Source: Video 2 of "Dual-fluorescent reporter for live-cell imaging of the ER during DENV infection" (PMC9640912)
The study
The authors build a plasmid-based reporter, FlavER, to follow flavivirus infection and the endoplasmic reticulum (ER) together in single living cells. It is one fusion protein anchored in the ER membrane: a cytoplasmic GFP with a nuclear localization signal, a flavivirus protease cleavage site, a transmembrane domain, and mCherry-KDEL in the ER lumen. It is designed so that cutting by the viral protease frees the GFP part to enter the nucleus.

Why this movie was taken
It is the uninfected (mock) control for a dengue virus time-lapse. Human U2OS osteosarcoma cells stably expressing FlavER are filmed by fluorescence microscopy. Three panels show the same field: left, "Rep", the reporter (magenta); middle, "ER", the ER marker (green); right, the merge, where overlap looks white or grey. The clock runs from 4:00 to 24:00 (hours:minutes), one image every 20 min. Widefield imaging can add out-of-focus signal over nuclei. No scale bar is visible in the frames provided.

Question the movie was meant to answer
In cells without virus, where are the reporter and ER signals, and does the location or brightness of either change over time?

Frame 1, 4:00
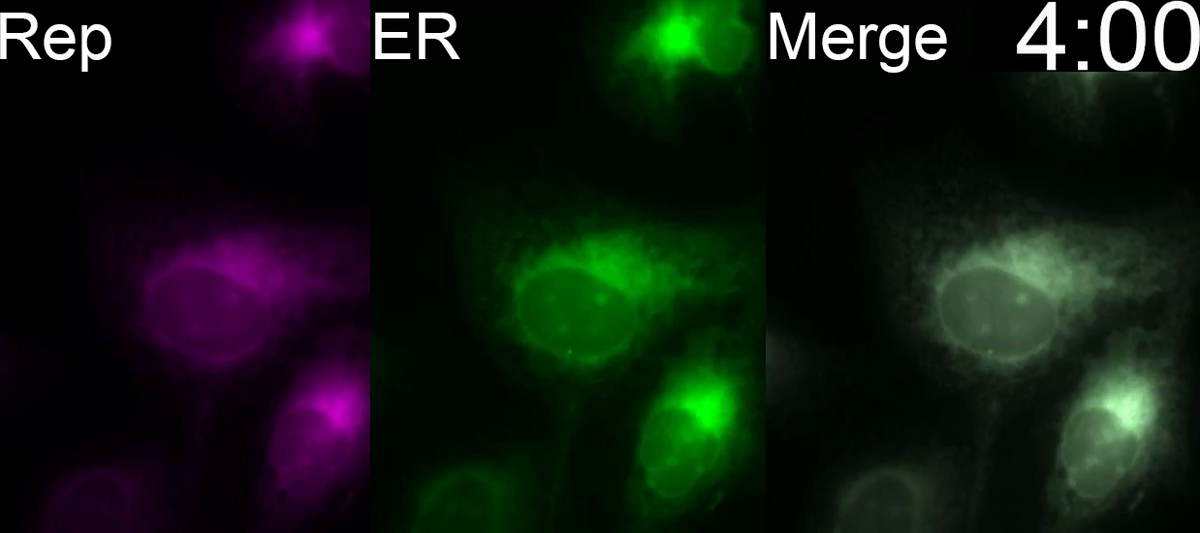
In these uninfected cells the FlavER reporter appears intact and held in the ER. The ER is one continuous membrane system, running from the nuclear envelope through dense perinuclear sheets into thin peripheral tubules, and it makes and folds membrane and secreted proteins. FlavER spans its membrane: the GFP part, with its nuclear localization signal, faces the cytoplasm, while KDEL retains mCherry in the lumen. Dengue protease should cut the linker and let GFP enter the nucleus. With no virus here, the experiment asks whether the tether holds for 20 hours without that enzyme.

At 4:00, reporter and ER marker trace the same structures in the central cell: the nuclear rim, a dense mass of ER on one side of the nucleus, and a fainter network thinning toward the periphery. The merge is nearly neutral, as expected if the two parts remain together. Neither nucleus nor cytoplasm shows reporter separated from the ER marker. The haze over nuclei occurs in both channels, so it is probably out-of-focus ER; the small intranuclear spots, also shared, may be nuclear-envelope infoldings. Neighbouring cells differ in brightness, probably through expression level and cell thickness, so each cell is best compared with itself over time.

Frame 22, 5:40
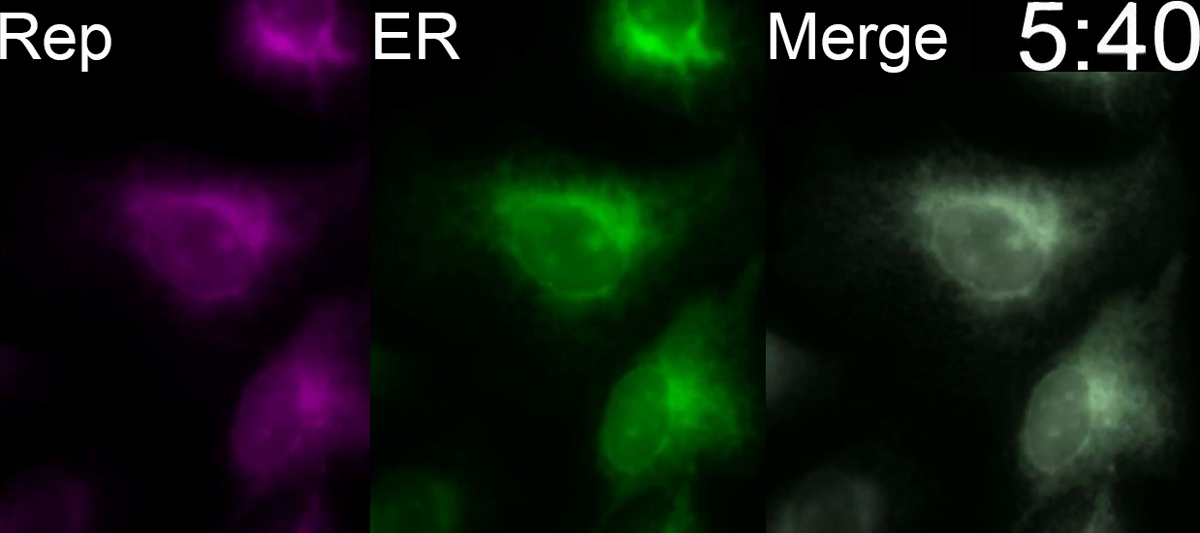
The cells are crawling and reshaping, and the ER is redistributed with them while FlavER stays in its membranes. The central cell carries its nucleus away from the thin rear process seen at 4:00, which fades early on and has probably been retracted. Its one-sided ER mass comes to form a cap along the advancing side of the nucleus. In the neighbour below it, the compact juxtanuclear ER opens mostly by 5:00 into a broad, reticulated fan as the cell spreads. The top cell's ER first gathers into a tight mass, then extends around its nucleus. In other cells, microtubule motors and tubule-shaping proteins move and remodel ER; the same probably happens here.

Reporter and ER marker make these shifts together, so the dimmer peak in the spreading cell probably reflects thinner ER, not reporter loss. No nucleus gains reporter independently of the ER signal, so there is no sign of cleavage. The intranuclear spots travel with their nucleus, which fits infoldings without proving them.

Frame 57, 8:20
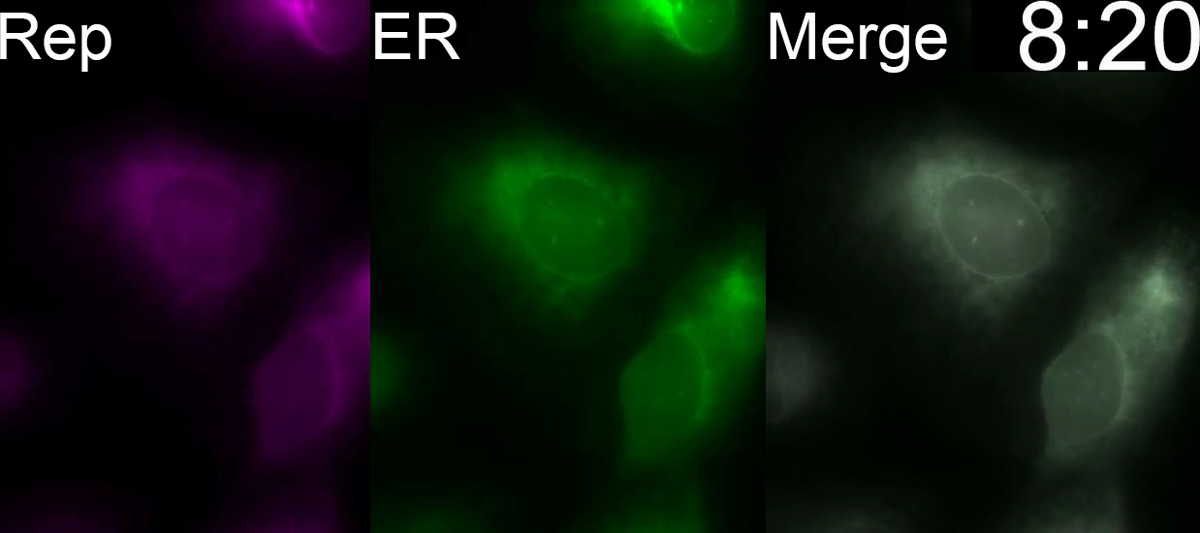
The cells keep repolarizing, and their ER is reorganized around the nucleus without FlavER leaving it. In the lower neighbour, the dense ER beside the nucleus disperses into a thin fan by 6:20. The cell then narrows, a bright band of ER lines the nuclear edge facing the fan at 7:00–7:20, and from 7:40 ER collects well ahead of the nucleus. By 8:20 the nucleus sits at the opposite end with little ER behind it and an angular outline toward the central cell, probably because actomyosin and microtubule forces are elongating the cell. The ER of the top cell forms a dense mass on one side of its nucleus.

The central cell's ER mass shifts around its nucleus, which barely travels. Between 7:00 and 7:20 the fine ER mesh blurs in neighbouring cells at once while nuclear rims stay crisp, so the focal plane probably moved up to mid-nucleus; the lost peripheral tubules need not have retracted. The central cell's perinuclear ER then falls by about a quarter in both channels by 8:20, but the signal summed over the cell and its surroundings falls only by about a tenth, which fits defocus or spreading better than FlavER loss. Nuclear haze remains shared and the merge near-neutral, so the tether still appears intact.

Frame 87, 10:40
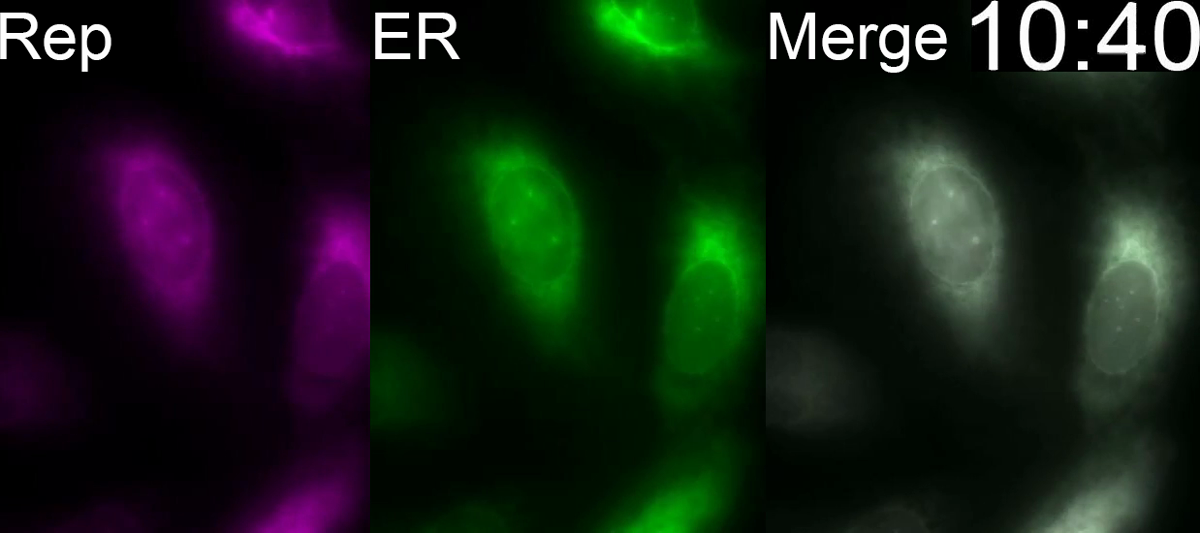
The central cell pulls in from its spread shape, and its ER is packed around the nucleus while FlavER stays in the membrane. From 9:20 to 9:40 its wide, faint ER draws into a bright sleeve, and the nucleus becomes about a tenth narrower without lengthening. By 10:40 the ER tapers at both ends, probably because actomyosin contraction has made the cell narrower and thicker. From 9:20 to 10:00 the signal over the nucleus rises by more than 40% in both channels and the ER beside it by about a fifth, too fast to credit easily to new synthesis. The rise comes as the cell changes shape, with no matching change in image sharpness, so greater thickness is the likelier cause. Haze over the nucleus is expected from ER stacked above and below it; freed GFP should raise only the reporter.

In the lower neighbour, the nucleus advances toward the ER ahead of it, closing the gap until the ER caps its front by 10:20–10:40 and leaving a faint tail behind. The cell probably moves its body forward by pulling or pushing the nucleus.

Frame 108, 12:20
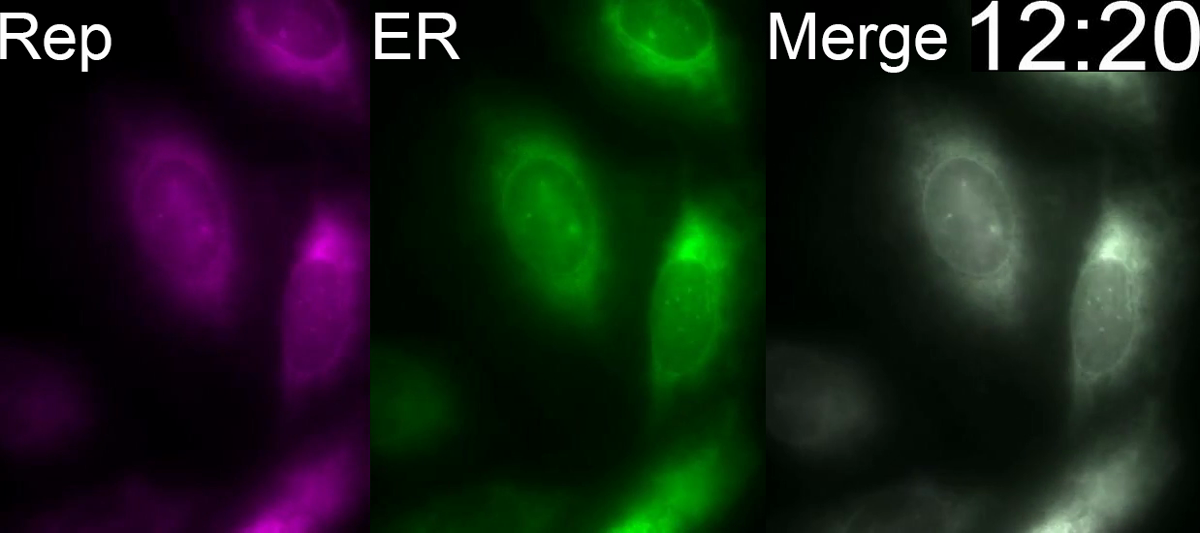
The cells are now mostly rearranging ER around nuclei that travel little, and FlavER stays with its membrane. In the lower neighbour, the nucleus stops closing on the ER ahead of it. That ER gathers into a compact mass by 11:00, sends streaks over the nuclear front at 11:20, loosens, then packs into a bright cap by 12:00–12:20. The nucleus narrows, and faint lines along it at 11:20 and 12:20 may be envelope wrinkles, probably from cytoskeletal squeezing. The top cell's nucleus shifts back into view after 11:40, with ER lining its near edge.

The central cell's ER sleeve relaxes slightly and dims in both channels, as modest respreading would produce. Its three main intranuclear spots keep their arrangement throughout, so they are stable structures attached to or within the nucleus; infoldings remain plausible. The bright cap and nuclear haze appear in both channels, so more than eight hours in, there is still no sign of GFP being freed.

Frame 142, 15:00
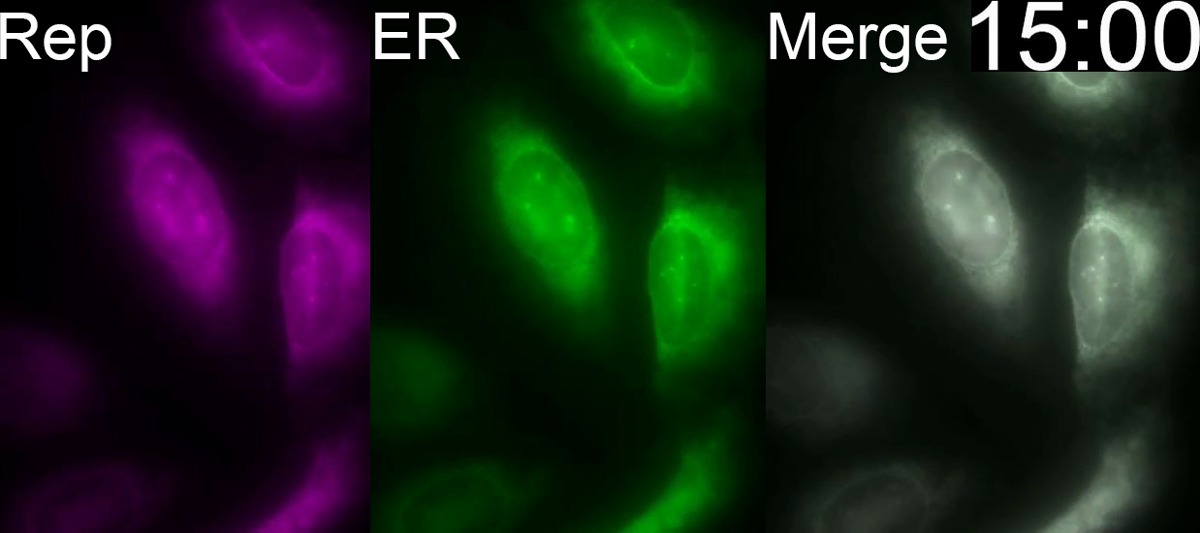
The lower neighbour redistributes its ER from a cap ahead of the nucleus into a fan along one flank, with FlavER still in the membrane. The cap loosens by 13:00 and spreads sideways by 13:40–14:00. The nucleus then advances into the space it held, fastest after 14:00, suggesting that the cell is turning or spreading sideways. From 14:20 a bright line runs along the nucleus, with spots on or beside it, in both channels. This is probably an envelope groove made by cytoskeletal squeezing, and it strengthens the infolding explanation, at least in this cell.

The central cell's nuclear haze and spots brighten from about 13:20, as its nucleus narrows, so renewed thickening is likely. The reporter is now stronger relative to the ER marker than at 4:00, but across the whole cell: the displayed reporter-to-ER ratio has risen from about 0.73 to 0.87 over the nucleus and from 0.70 to 0.83 over the ER beside it. The lower neighbour has shifted similarly. Freed GFP should favour the nucleus, so this points to a slow change in the two fluorophores or their background; the movie does not show which. There is no reporter-only nuclear gain of the kind cleavage should produce.

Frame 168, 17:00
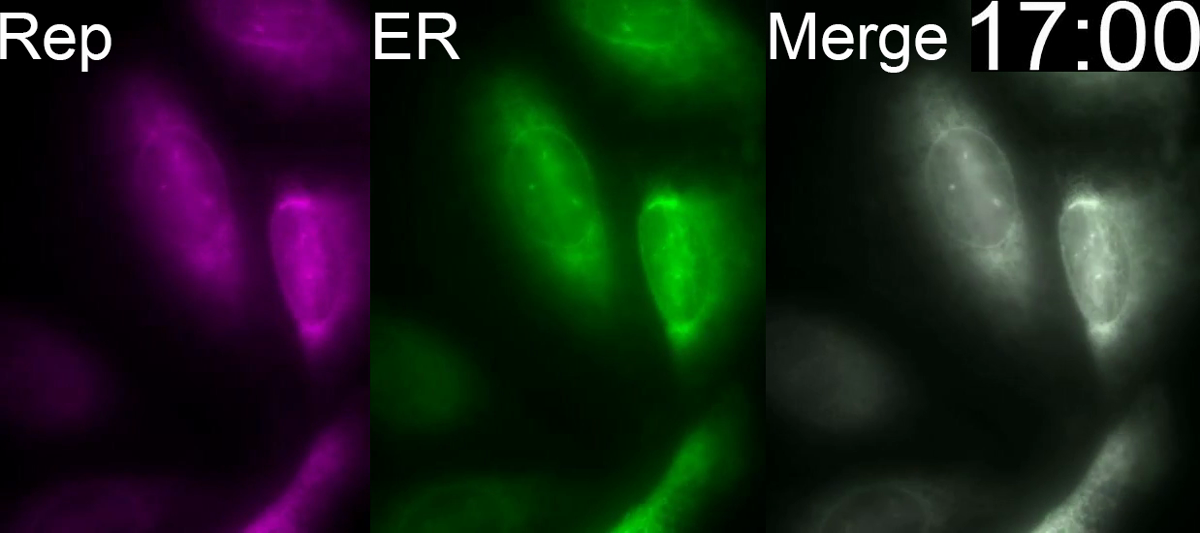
The lower neighbour gathers ER at both ends of its nucleus, and FlavER moves with it. ER collects at the rear pole from 15:40, while the fan along its flank grows fainter. The nucleus moves slightly forward, its rear half tapers, and ER at the front condenses into a bright cap by 17:00. Streaks along the nucleus strengthen at 16:00 and 16:40, consistent with an envelope folding under lateral squeezing, probably by actomyosin.

The central cell does the opposite after 15:40: its nuclear haze falls by about a fifth while the ER beside the nucleus falls by only about a tenth, the nucleus widens slightly, and its rim becomes easier to see, probably as the cell respreads and thins. Because one cell dims while its neighbour brightens, bleaching or a lamp change cannot explain both.

The central nucleus loses reporter haze along with ER haze, which supports out-of-focus ER as the main source of that haze. Its reporter signal relative to ER is only about 5% above that of the ER beside it, the same small excess as at 4:00, so the slight reporter tint is not a growing nuclear pool and cleavage-like accumulation is not seen.

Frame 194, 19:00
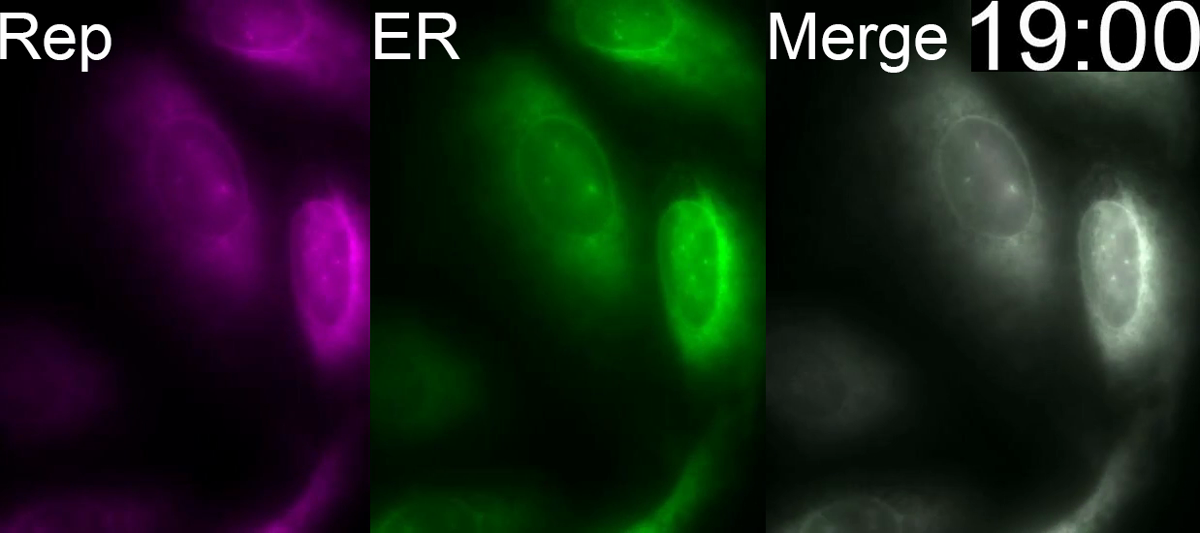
The lower neighbour moves its ER from the two ends of its nucleus to one flank, and FlavER goes with it. The front cap gives way by 17:20–17:40 to a dense streak over the nuclear front. The ER becomes more diffuse by 18:20, then packs into a bright wedge at 18:40 that lengthens by 19:00 into a band along the flank facing away from the central cell. The tapered nucleus rounds into an oval, probably because lateral squeezing eases. The long streaks over it disappear while its spots persist, so some streaks were probably transient folds or overlying ER, separate from the spots.

The central cell keeps dimming in both channels while its nucleus widens slightly, as continued thinning would produce, and the top cell's ER brightens along its nuclear edge. The merge looks more reporter-weighted than it did early on, but the central nucleus and the ER beside it share that shift: their reporter-to-ER ratios differ by only 2–7%, as at the start. The reporter over the nucleus also drops with the ER haze, which does not fit progressive accumulation of free GFP.

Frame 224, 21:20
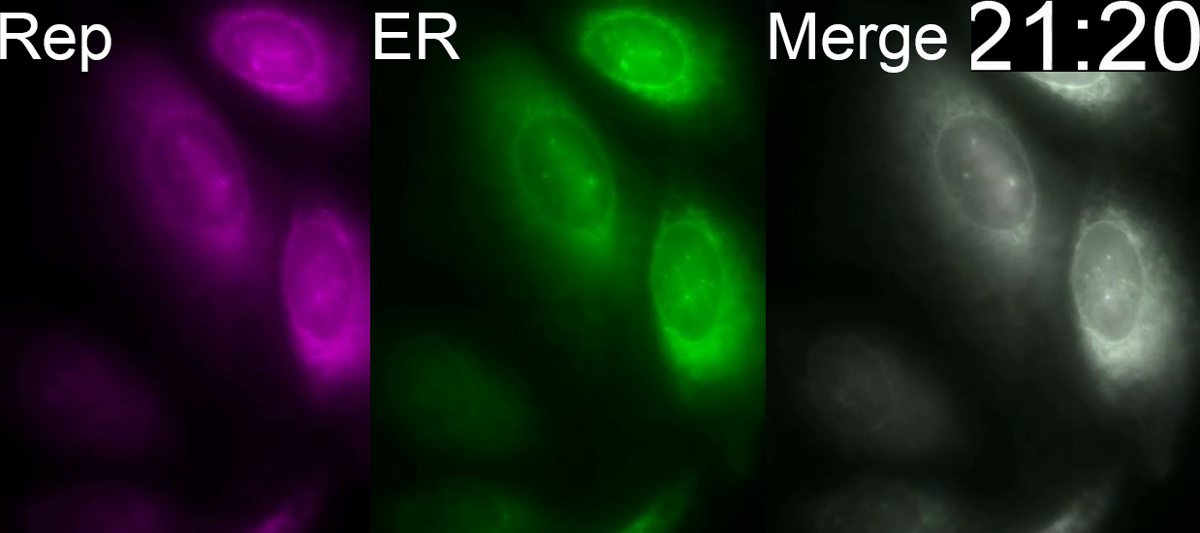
The lower neighbour unpacks the ER band along its nucleus and re-gathers it toward the pole farthest from the top cell, still carrying FlavER. The band loosens by 19:40–20:00, leaving a crisp nuclear rim. At 20:20 the nucleus is narrower and bright curved lines outline its half nearest that pole; by 21:20 it has broadened, the lines have gone and the spots remain, fitting transient folds or overlying ER. The nucleus then shifts toward the gathered ER, trailed by thin wisps of ER, so the cell is probably reversing or re-anchoring its nucleus. The top cell brings its nucleus fully into view, mostly after 20:20, wrapped in dense ER.

A dim cell at the bottom edge probably divides. Its smooth nuclear rim, buckled at 19:00, is gone at 19:20, when the cell is rounded and bright with dark patches in its ER. It is mostly out of view until 20:20, when it is still compact; a small nucleus appears by 20:40 and the cell respreads by 21:20. The patches may be chromosomes excluding ER, but chromosomes are unlabelled and no second daughter is seen. Reporter and ER patterns match throughout, so FlavER appears to stay in membranes even when the envelope should be open.

The central cell dims until about 20:20, then partly recovers in both channels. Its nuclear haze is lopsided and not bounded by the rim, unlike freed nuclear GFP.

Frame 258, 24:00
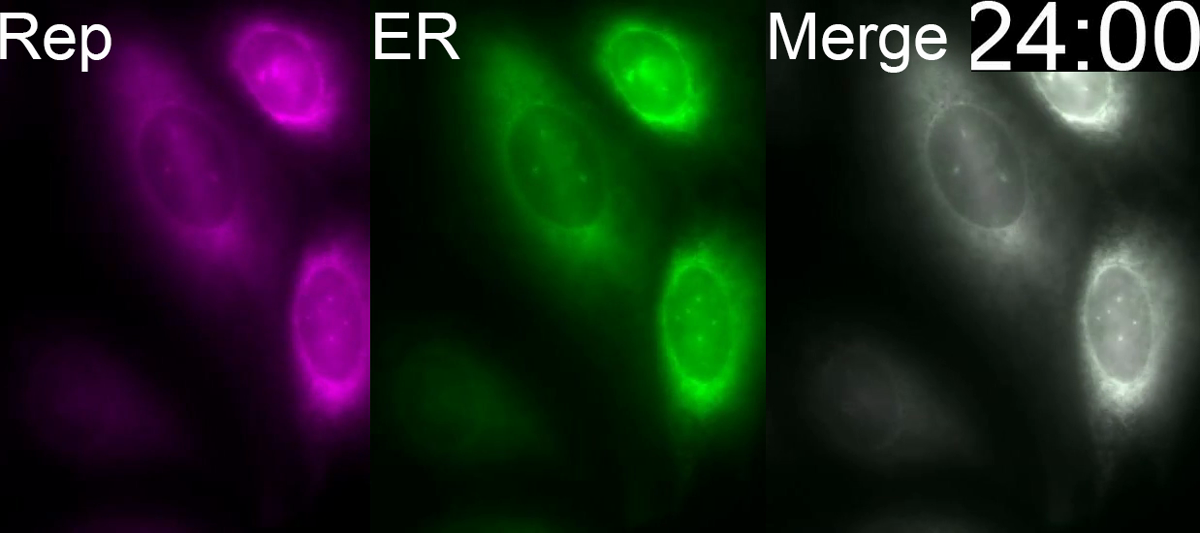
The lower neighbour spreads its one-sided ER into a shell around the whole nucleus, and FlavER follows it to the end. As the nucleus moves away from the top cell, the polar ER mass evens out by 22:40. The ER brightens along the flank facing the central cell at 23:00, then extends from both poles by 24:00. The cell has probably lost much of its front-rear asymmetry, perhaps by pausing its migration.

The central cell brightens over its nucleus at 22:00–22:20 in both channels as the nucleus narrows, then dims by about a quarter by 23:20 as the nucleus broadens by about a tenth and its rim clears, consistent with respreading. Its nuclear haze changes from a patch near one spot to a band along the nucleus; freed GFP should fill the nucleoplasm more evenly, so overlying ER remains likelier.

The merge is more reporter-weighted than at 4:00 in both cells, but over nucleus and ER alike: in the lower neighbour both reach a reporter-to-ER ratio of about 0.93, and in the central cell about 0.9. In the infected companion movie, two nuclei exceed their own ER in this ratio more than twofold by about 17:00. Here the excess stays within a few percent after 20 hours: without virus, most FlavER appears to remain tethered, while its local brightness follows ER rearrangement and cell shape.

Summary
The FlavER reporter marks an ER that the cells keep remodelling while the reporter stays largely membrane-bound. Its GFP part faces the cytoplasm with a nuclear localization signal, but the transmembrane anchor holds it to ER continuous with the nuclear envelope; viral protease should release it. Without virus, reporter and ER marker move together.

From 4:00 to 8:20 the central cell shifts its one-sided ER mass around the nucleus, while the lower neighbour spreads, then places ER ahead of its nucleus. The fine peripheral mesh blurs across the field between 7:00 and 7:20, probably a focus change. The central cell's ER packs into a sleeve at 9:20–10:40, brightens again by 15:00, and dims from 15:40 as the cell probably respreads. The lower neighbour moves ER from a front cap (12:20) to a flank fan (15:00), both nuclear ends (17:00), a flank band (19:00), and finally a perinuclear shell (24:00). A cell at the bottom edge probably divides between 19:00 and 20:40. Actomyosin and microtubule motors probably drive these changes; neither was imaged.

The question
Both signals lie in the nuclear rim, perinuclear ER and fainter peripheral ER. Their distribution changes together: compare one-sided ER at 4:00 and 8:20 with perinuclear ER at 15:00 and 24:00. Local brightness follows cell shape: after 7:20, the central nuclear haze rises when its nucleus narrows and falls when it widens. The lower neighbour's ER roughly doubles in brightness from 8:00 to 24:00, while the central cell rises and falls, so bleaching alone cannot explain the pattern.

One slow trend is shared. The displayed reporter-to-ER ratio climbs by roughly 30% in both measured cells, from about 0.7 to 0.9, over nucleus and ER alike. It could come from mCherry bleaching or maturation, turnover or background; the movie cannot say which. A similar rise occurs over the ER of infected cells in the companion movie before their reporter is cut.

The movie answers clearly that no strong, reporter-only nuclear accumulation occurs. The nuclear reporter-to-ER ratio stays within about 10% of that in the neighbouring ER for 20 hours, with no upward drift, while two infected nuclei reach more than twice their ER's ratio by about 17:00. A very small constant leak cannot be excluded, because widefield haze covers the nuclei and few cells are visible.

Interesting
1. Small intranuclear spots persist in both channels and, in the central cell, travel with the nucleus. They could be nuclear-envelope infoldings bringing ER deep into the nucleus; in other cells such invaginations carry ER membrane proteins and are stable in interphase (PMC9243388). Confidence is moderate; surface folds or aggregates could look similar. Confocal stacks with lamin and nuclear-pore labels, or electron microscopy, would test this.

2. The lower neighbour's ER changes sides within one to a few hours as its nucleus shifts and reshapes. In migrating cells ER can be biased toward the front (PMC7195445), so its ER may follow a reorienting polarity. Repositioning is clear; the mechanism is a guess. Centrosome and microtubule labels, with nocodazole or blebbistatin treatment, would test it.

3. Curved lines cross the lower nucleus (16:00–17:00, 20:20), then vanish while spots persist. They may be reversible envelope wrinkles. In other human cells, wrinkles appear when cells round up or lose F-actin (PMC13650492), so nuclear rounding rather than active squeezing could make them. Confidence is low to moderate, because overlying ER could mimic them. Fast confocal imaging of lamin and F-actin, with controlled cell confinement, would separate these.

4. The bottom-edge cell loses its nuclear rim, rounds up and regains a nucleus within about 100 minutes, and reporter and ER patterns still match. If it is mitosis, the tether holds while the envelope is open. Confidence is moderate: much of the cell is out of view. A DNA label and a shifted field would test it.

